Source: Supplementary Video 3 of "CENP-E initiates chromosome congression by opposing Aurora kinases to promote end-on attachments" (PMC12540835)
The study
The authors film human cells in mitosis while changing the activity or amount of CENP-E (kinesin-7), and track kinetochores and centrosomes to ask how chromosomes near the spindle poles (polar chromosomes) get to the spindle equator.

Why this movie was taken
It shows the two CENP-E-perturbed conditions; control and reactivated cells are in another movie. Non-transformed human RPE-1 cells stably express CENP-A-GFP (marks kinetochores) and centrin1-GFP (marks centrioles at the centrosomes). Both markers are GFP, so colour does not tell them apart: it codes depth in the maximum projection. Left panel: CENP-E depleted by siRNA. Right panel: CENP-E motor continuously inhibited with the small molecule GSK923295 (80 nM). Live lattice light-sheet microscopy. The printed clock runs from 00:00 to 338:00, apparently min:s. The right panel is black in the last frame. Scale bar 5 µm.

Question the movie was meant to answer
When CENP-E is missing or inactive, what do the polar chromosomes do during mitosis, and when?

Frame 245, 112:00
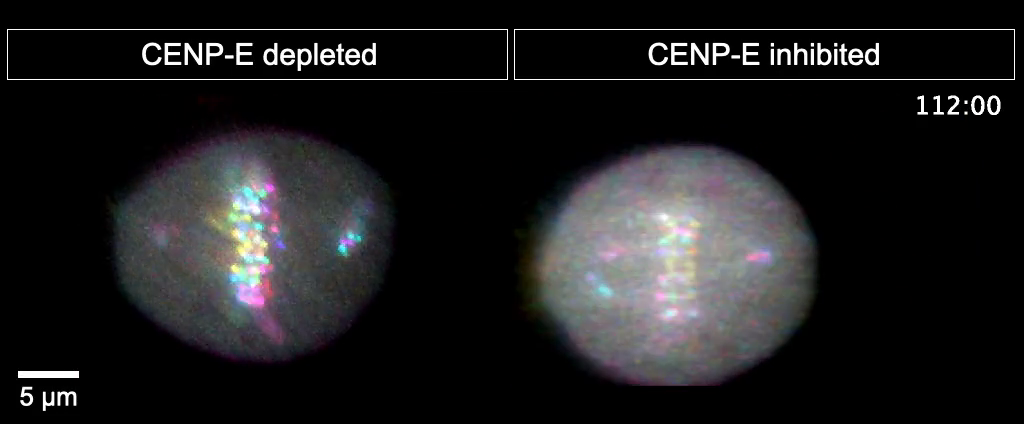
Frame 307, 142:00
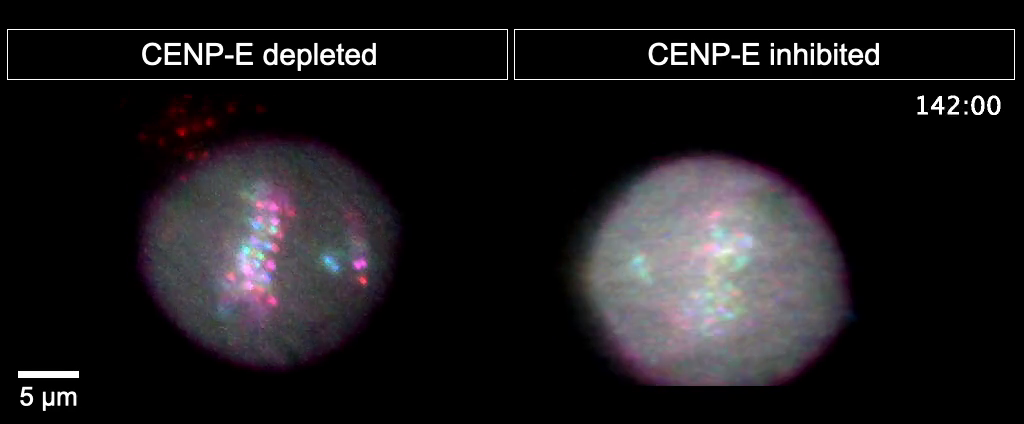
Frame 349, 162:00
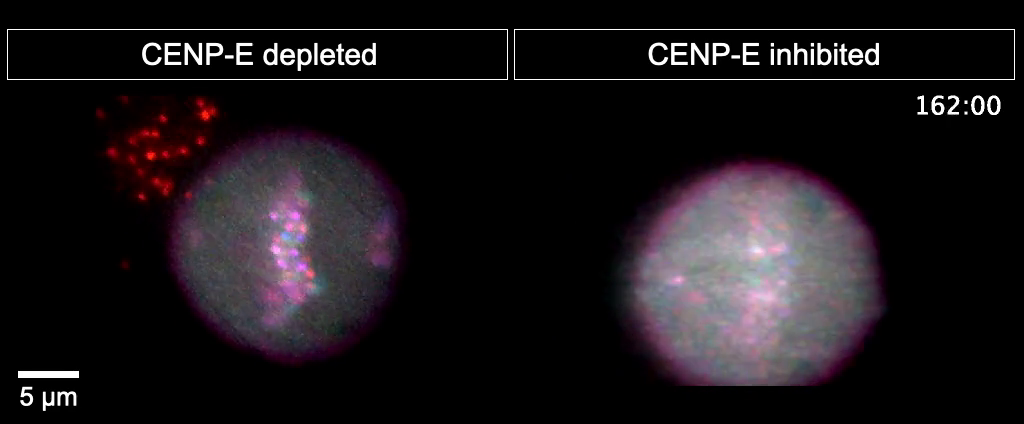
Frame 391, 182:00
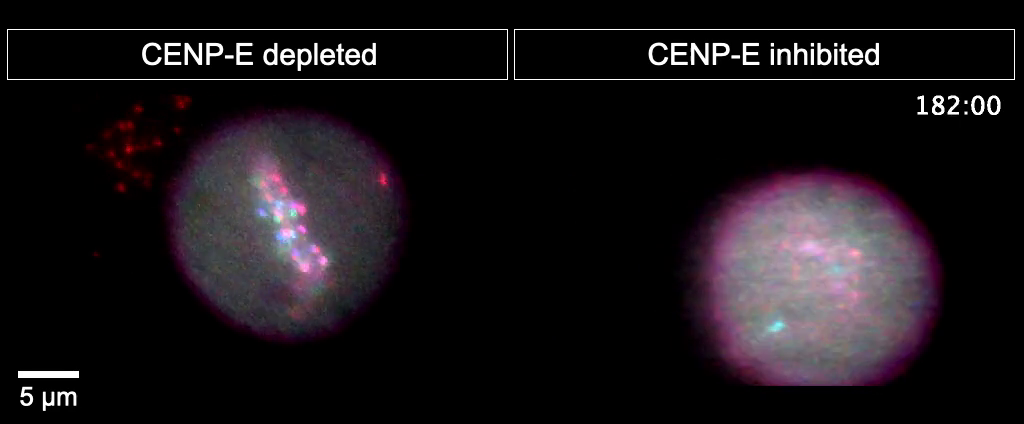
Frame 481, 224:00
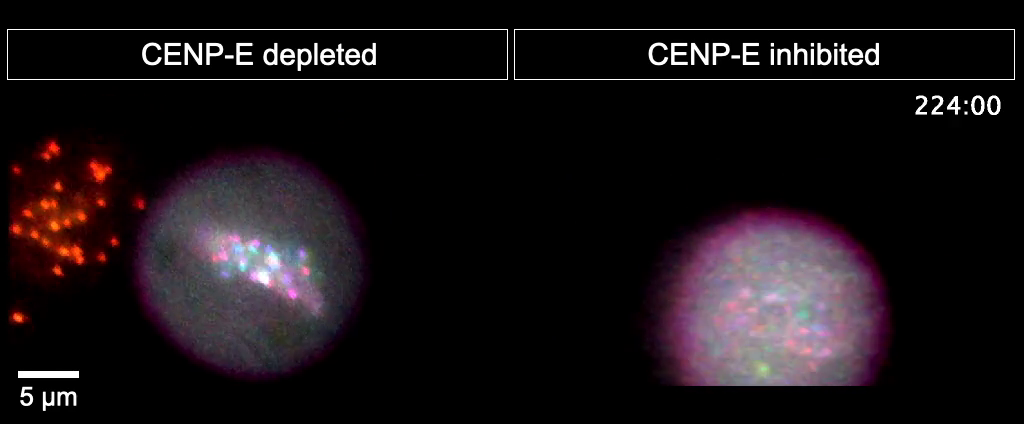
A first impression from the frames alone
Chromosome arms trail poleward while the kinetochores lead, suggesting a pull at the kinetochore more than a push on the arms. Frames: at 164-174 min the pair moves to the plate with faint streaks behind it on the pole side, and a pair arriving near 96 min also drags a streak. Knowledge: polar ejection forces from chromokinesins push arms away from the pole, so arms moved mainly by them would tend to lead or lie toward the equator. Inference: without CENP-E the moving force probably acts at the kinetochore, for example through a fibre to the opposite pole. The faint arm signal would be a free readout of where force acts, if it is chromatin-bound CENP-A-GFP.

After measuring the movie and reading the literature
Kinetochores lead and arms trail as chromosomes align
In one human cell lacking the motor CENP-E, 2 of 7 scored chromosomes visibly swung round on leaving the spindle pole, so that the kinetochores went first and a faint arm dragged behind (no arm could be made out in the other five); this fits a pull at the kinetochore but does not show what pulls.

What cannot be shown here comes first: there is no DNA or microtubule label and no chromokinesin removal in this movie, so neither the nature of the streaks nor the cause of movement is tested. The count is 2 of 7 scored crossings in one CENP-E-depleted cell.

Within those limits the observation holds. The last polar chromosome carries a rod 3-4.5 µm long, 11-29 grey levels above background, that persists while the kinetochore is almost still and has its own depth colour, so it is not a motion or compression trail. It is probably a chromosome arm seen through diffuse CENP-A-GFP.

At the pole the rod lay sideways or slightly towards the equator. It then turned to point straight back at the pole: about 110-130 deg at rest, 40-50 deg as the move began and 0 deg in mid-crossing, by hand-placed tips and by a search that does not use them. While the kinetochore advanced 3.5 µm the tip retreated by about 0.9 µm. The chromosome at 92-98 min goes from about 70-85 to 30 deg, less smoothly. A chromosome driven only through its arms would not be expected to do this, so in these two events the net force probably entered near the kinetochore.

Several results narrow the claim. About a third of the turn came before the sustained move, which tumbling could explain. The angle rose again at arrival. Five crossings show no resolvable arm, and some crowded ones score as high as the positives in a biased scan. In Movie 4, with CENP-E active, one chromosome trails an arm and another may carry its arm ahead. Trailing is thus not special to CENP-E loss, and residual CENP-E gliding would look the same as a fibre from the opposite pole. Arm ejection is not excluded as a helper.

The source paper does not discuss arm direction in the text found or figures viewed. It does plot the turning of the sister-kinetochore axis and the growing stretch before alignment in CENP-E-depleted cells (Supplementary Fig 1b-d), shows end-on conversion before most movement (Fig 3), and shows that Kid plus Kif4a depletion does not stop congression under Aurora B inhibition (Fig 5c). An earlier study assigned CENP-E-depleted congression to depolymerisation-coupled pulling.

Verdict: observation confirmed, interpretation partly supported, a visible example of a known principle. What is left as new is small: where the arm lies in two chromosomes. The deciding test is DNA, kinetochore and microtubule imaging with arm angle scored against end-on conversion, with and without chromokinesins.

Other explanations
1. Kinetochore gliding by residual CENP-E after siRNA, or another kinetochore-based motor or bundle sliding (0.25): would look the same. For: siRNA may be incomplete, and an arm trails with CENP-E active. Against: the paper's similar velocities and end-on conversion. Arm direction cannot separate this from a fibre pull.
2. Arm pushing as the sole driver (0.08). For: the arm at rest lies sideways or slightly equatorward, and part of the turn precedes the move. Against: during the move it swings poleward and lags. Arm ejection may still assist or set the resting position.
3. Free rotation, obstruction or drag: the chromosome may turn by random tumbling near the pole before being pulled. The turn before the move fits this; likely contributes (0.5, not exclusive).
4. Not arms: motion trail, compression ghost, centriole or microtubule label (0.06-0.08). Against: persistence, depth colour, rod length, attachment to one pair.
5. Visibility bias: only long arms lying flat are seen, so 'arms usually trail' is not established.

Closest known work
Nearest: PMC12540835 (source, opened): sister-axis turning and stretching before alignment without CENP-E, and congression without chromokinesins. Left as new: only the position of a faint arm relative to the kinetochore in 2 chromosomes.
PMC4282051 (opened, passages): congression in CENP-E-depleted HeLa cells is 'almost certainly due to biorientated kinetochores utilising depolymerisation-coupled pulling'; same force assignment, arm direction not found in the passages read.
PMC5372006 (review, opened, passages): kinetochore pulling against arm ejection, and Kapoor 2006 sliding by a leading kinetochore; trailing arms without CENP-E not found in what I read.
PMC9101661 (review, opened, passages): chromosomes congress after arm ablation; the kinetochore axis turns parallel to the spindle during congression.
PMC12540731 (companion, opened, word search): nothing found on chromosome-arm direction.
PMC6359495, PMC4742958: seen in search results only, not opened.

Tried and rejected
The first angular profile was contaminated by neighbours and the plate, and some kinetochore seeds jumped; kept only as a warning. The best-of-13 scan is biased upward and does not separate positives from crowded crossings. The all-direction search with jittered seeds replaced dependence on hand-placed tips for the two events, though kinetochore seeds remain hand-placed. Inhibited panel: too hazy. Yellow streaks at the left of the plate (207-260) point poleward long after arrival, so a poleward arm alone is not proof of drag. An earlier equatorward streak near the 96-min chromosome (165-175) is dropped as evidence because its identity is uncertain. Literature searches (18, 19, 26, 27, 31-33, 37) found no paper scoring arm direction without CENP-E, but they cover open titles and abstracts only.

